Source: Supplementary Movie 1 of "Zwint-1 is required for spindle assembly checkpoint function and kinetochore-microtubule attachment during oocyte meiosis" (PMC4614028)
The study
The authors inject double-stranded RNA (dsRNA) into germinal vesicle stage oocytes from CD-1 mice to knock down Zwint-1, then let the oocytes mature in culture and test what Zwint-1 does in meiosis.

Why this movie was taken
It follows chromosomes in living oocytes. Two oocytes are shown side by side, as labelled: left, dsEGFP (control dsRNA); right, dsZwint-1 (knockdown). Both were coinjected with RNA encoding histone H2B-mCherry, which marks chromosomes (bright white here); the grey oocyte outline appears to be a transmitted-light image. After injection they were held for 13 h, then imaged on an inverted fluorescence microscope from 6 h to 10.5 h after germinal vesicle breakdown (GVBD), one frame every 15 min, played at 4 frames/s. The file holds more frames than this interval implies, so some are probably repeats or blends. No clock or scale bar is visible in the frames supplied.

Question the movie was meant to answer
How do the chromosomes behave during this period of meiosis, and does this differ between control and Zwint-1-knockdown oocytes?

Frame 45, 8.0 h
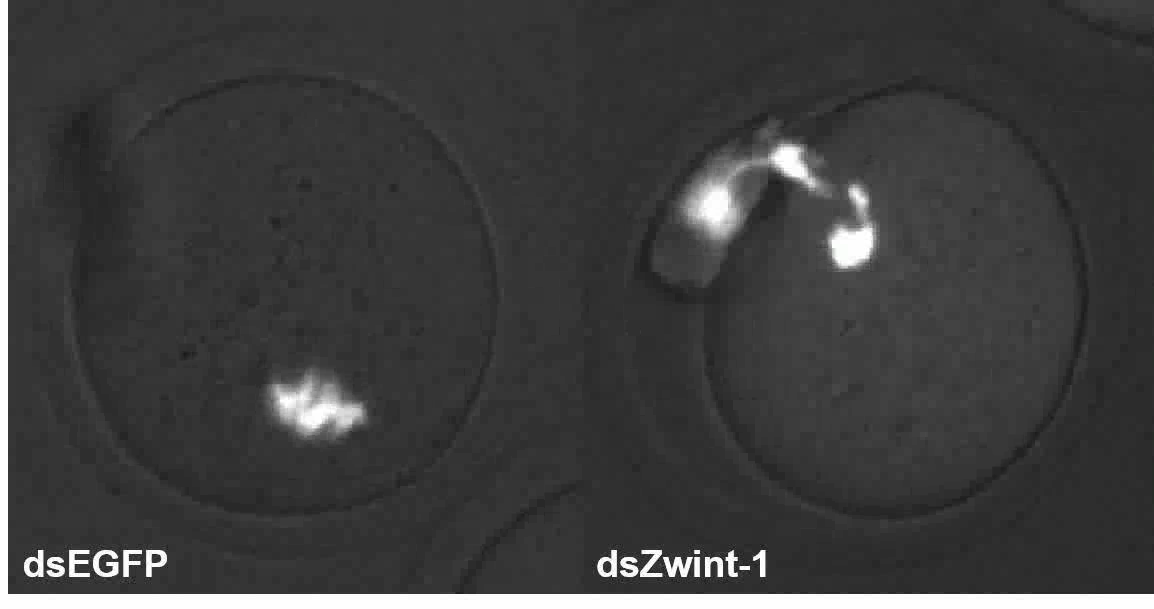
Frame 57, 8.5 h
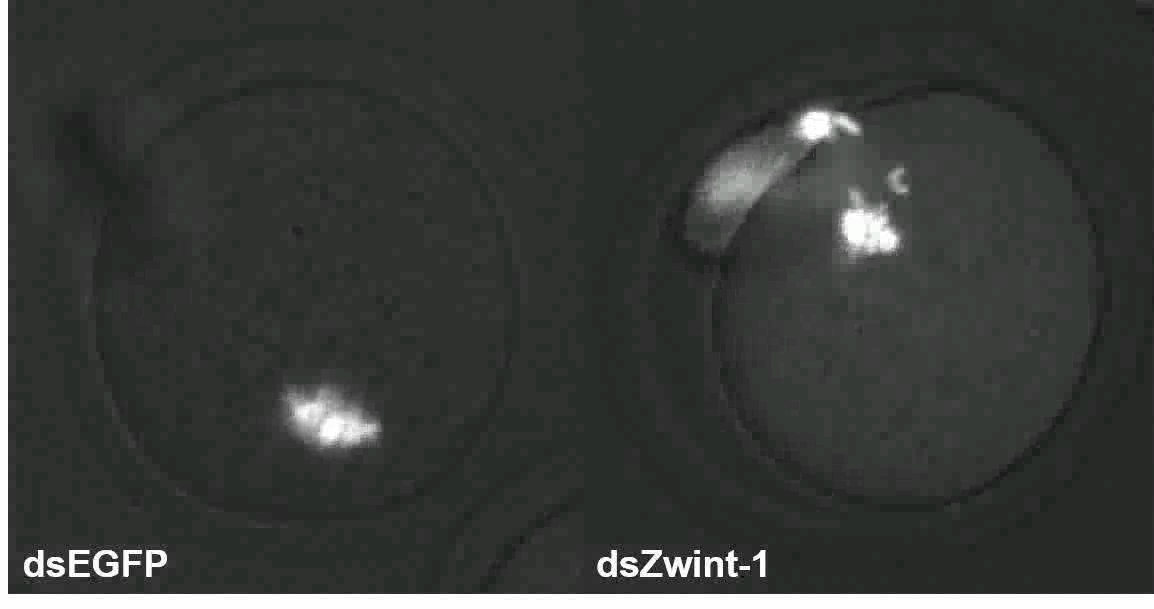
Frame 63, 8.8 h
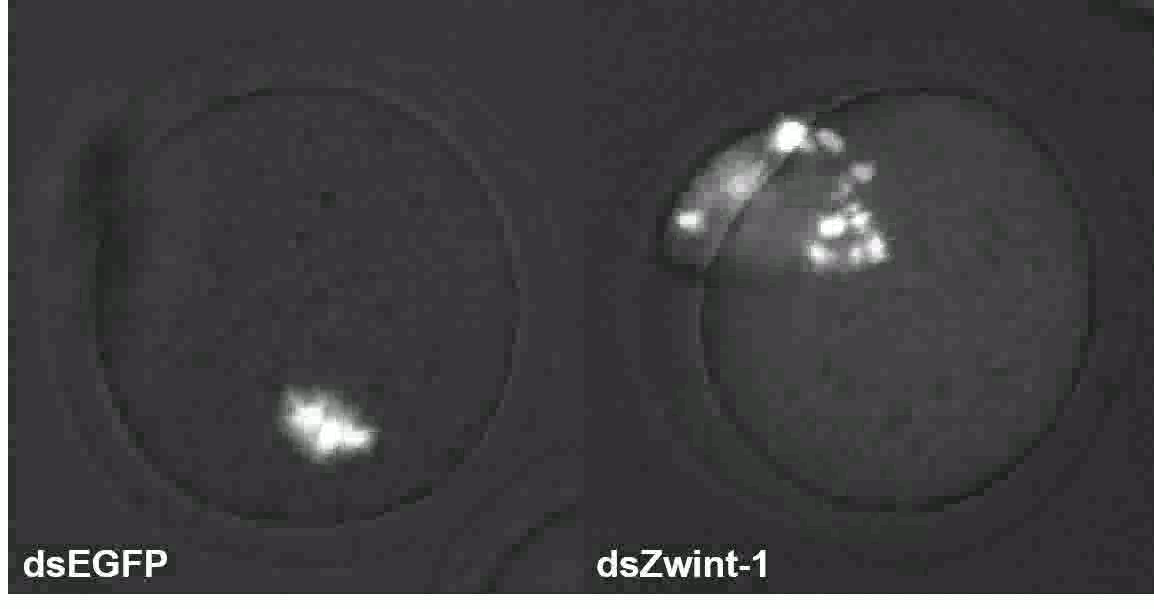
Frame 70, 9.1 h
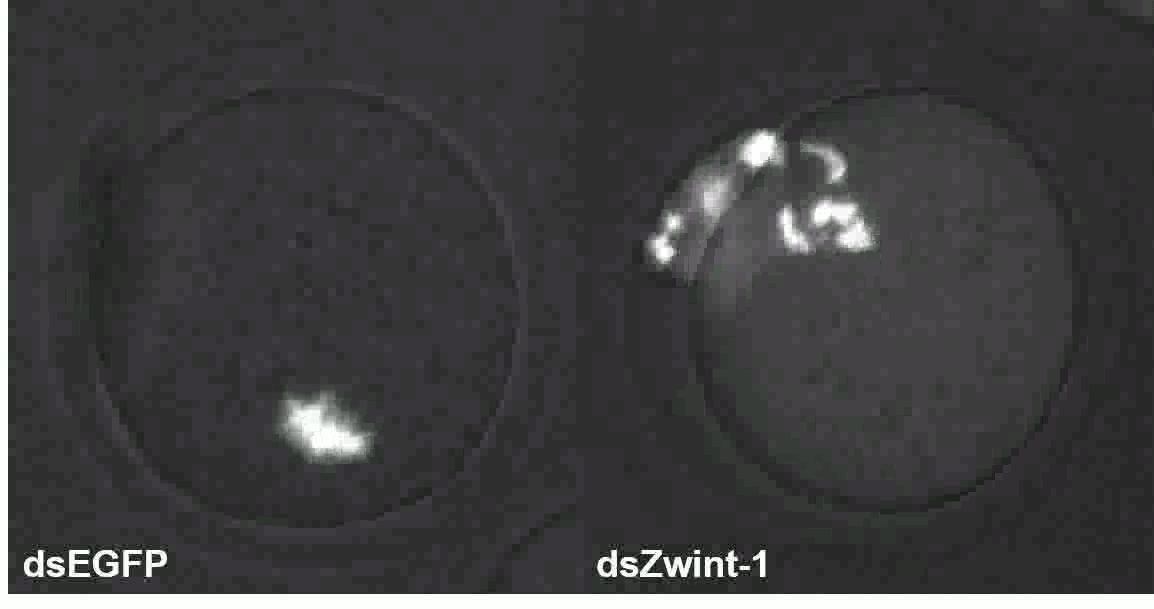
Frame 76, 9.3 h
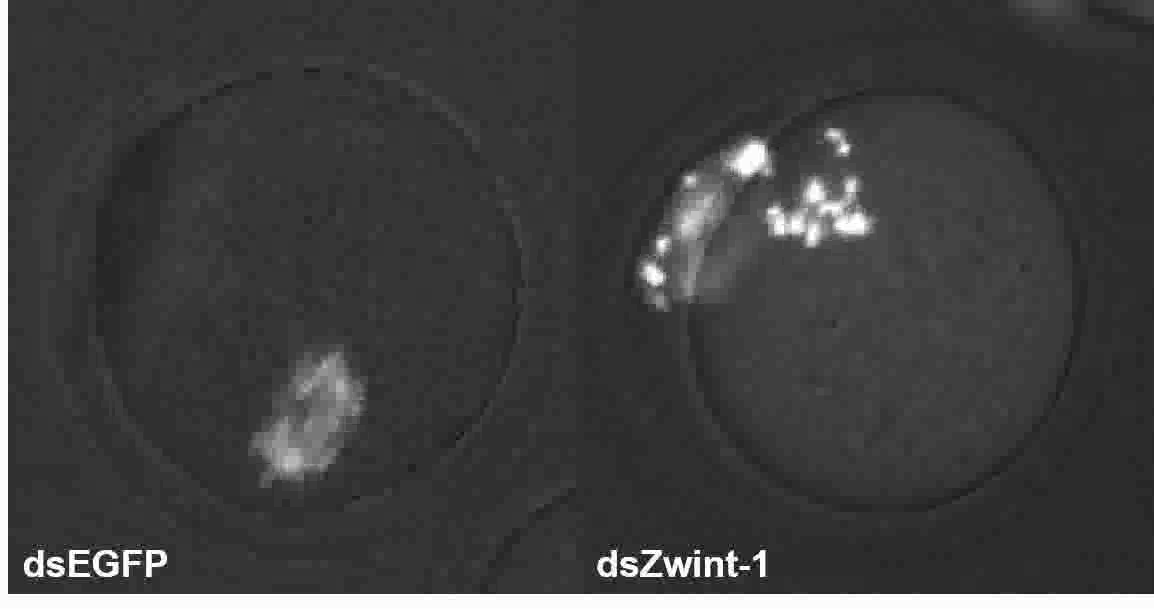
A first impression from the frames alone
A piece of the broken anaphase bridge may be inherited by the egg and drawn into its meiosis II chromosome band. Seen: at 8.0-8.2 h the neck clump has a tail toward the egg. By 8.3-8.5 h the tail is a separate curved piece. An arc lies in that place at 9.1 h and a two-lobed body at 9.3-9.6 h. The two-lobed body then closes most of its gap to the band by 10.5 h, while the neck clump stays put. Inference: this may be one object throughout, meaning chromatin on the polar-body side of the break was kept by the egg and still had a working kinetochore or chromokinesin grip. That would be a route to chromosome gain: late rescue of a laggard into the wrong set. Its two lobes suggest a sister pair. Identity across 15 min steps is uncertain, especially at 8.8 h, when several faint bodies lie there.

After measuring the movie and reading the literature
A stray chromosome piece nears the egg's chromosomes
In one Zwint-1-knockdown mouse egg (1 of 1 shown), a loose chromosome piece near the polar-body neck moves close to the egg's main chromosome group late in the movie, but the frames are too sparse to show that it came from the broken chromatin bridge, and nothing shows that the egg gained a chromosome from the wrong set.

What is missing comes first. Whether the loose piece has a centromere or spindle attachment, and which homologue it belongs to, cannot be tested: the movie shows histone only. Whether it is the bridge remnant was tested and stayed undecided. All that follows is 1 knockdown egg, one plane, about 17 exposures.

When a mouse oocyte divides in meiosis I, one set of homologues should go to the polar body and one stay in the egg. Here chromatin is strung through the polar-body neck and then breaks. The first reader proposed that the neck-side end was kept by the egg and drawn into its meiosis II chromosomes.

The parts are real. In 3 of 3 exposures after the break there are two loose bodies, a tail beside the neck and another beside the egg chromosomes, which the reader's single track does not weigh. An arc follows, then a two-lobed body to the end. With drift removed by fitting the rim, its gap to the band first widens from 25 to 39 px, then falls from 36 to about 12 px mainly in one step. The fall is 22-26 px at five thresholds, while the neck moves about 6 px and the band covers about a third of the closing. Two results count against a clean capture: a second small body also comes about 7 px nearer, and final contact disappears at high thresholds. The control has no stray piece in 4 of 4 later exposures.

Identity fails to settle. From tail or second body to the two-lobed body, the egg frame favours the tail (25 versus 36 px), the neck frame neither (55 versus 57), the band frame the second body (42 versus 9). Rotation correction links the second body to the arc within 3 px; light content favours the tail. I put the tail at about even.

Meaning is modest. By eye the tail is on the egg side of the neck, so return from the polar body is not seen. The sequence fits ordinary prometaphase II, where egg chromosomes scatter up to 15 um and congress in about 70 min. Many laggards resolve correctly, and egg gain after checkpoint-protein knockdown is documented.

The paper reports laggards, MetII misalignment and aneuploidy with single chromatids. Its figures and supplement never follow one piece. I score this as a low-interest case of a known kind.

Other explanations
1. The two-lobed body was already beside the egg set, so nothing was recaptured from the neck: about 30%. For: band-frame distance 9 px and arc prediction within 3 px. Against: its light (14-30k versus 43-52k), and a band-edge arm at f79 is an equally good successor in the egg frame (14 px).
2. Gain from the wrong set: at most about 10%. In the brightened images the tail is on the egg side of the notch beside the neck, and by f72-79 the dark egg outline passes between the neck clump and the piece (by eye; the fitted circle also takes in the polar body and cannot decide this). So return from the polar body is not seen, and its homologue is unknown. Staying in the egg may be correct segregation.
3. Focal shift or rotation gives the approach: about 20%. For: one plane, one step, the band shifts, and the small body's gap also falls by about 7 px. Against: the two-lobed body's gap falls about three times as much at every threshold, with a stable neck.
4. Compression, repeated frames or drift: under 5%; the bodies persist over several exposures.
5. The two lobes are not a sister pair but overlapping chromatids or one bent chromosome: about 60%; not separable here.

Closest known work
Nearest: PMC6680117 (opened, passages), 3D tracking from anaphase I to metaphase II in mouse oocytes. Same: scattered chromosomes congress to the MII plate. Differs: euploid cells, centromere labels, no laggard at the neck.
PMC2765619 (opened, passages): Bub3 RNAi, mouse; straggling and lagging chromosomes at anaphase I, misaligned MII chromosomes, one egg/polar body pair with 29/11. Same: egg gain after losing a checkpoint protein is known. Differs: fixed cells.
PMC13192740 (opened, passages; preprint): juvenile mouse oocytes, 92.2% with anaphase I lagging, 23.3% aneuploid among those completing MI. Same: most lagging is compatible with a euploid egg. Differs: excess cohesion.
PMC4507009 (opened, passages): kinetochore tracking of MI errors with age; predivision, not neck laggards.
PMC4614028 (opened): same movie, no fate of a piece.
PMC5342138 (abstract only): Spc24 depletion, similar class.
Left as new: only one unlabelled example of a loose egg-side piece nearing the MII band.

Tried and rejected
Nearest-neighbour linking in egg, neck and band frames: conflicting identities at f67-79, so a single track was rejected. Neck+band rotation: linked the second body to the arc, but the arc's light matches both pieces summed, so the link is not exclusive. Drift as cause of approach: rejected (rim fit, stable neck). Steady drawing-in: rejected, the gap first widened. Full merging at f104: not upheld, as it vanishes at thresholds 180-200. My earlier use of the fitted circle to place the tail inside the egg was dropped because the circle includes the polar body. Counting chromatids from light was not attempted because band and neck saturate. Literature searches found no exact match; that covers only the searchable open set.

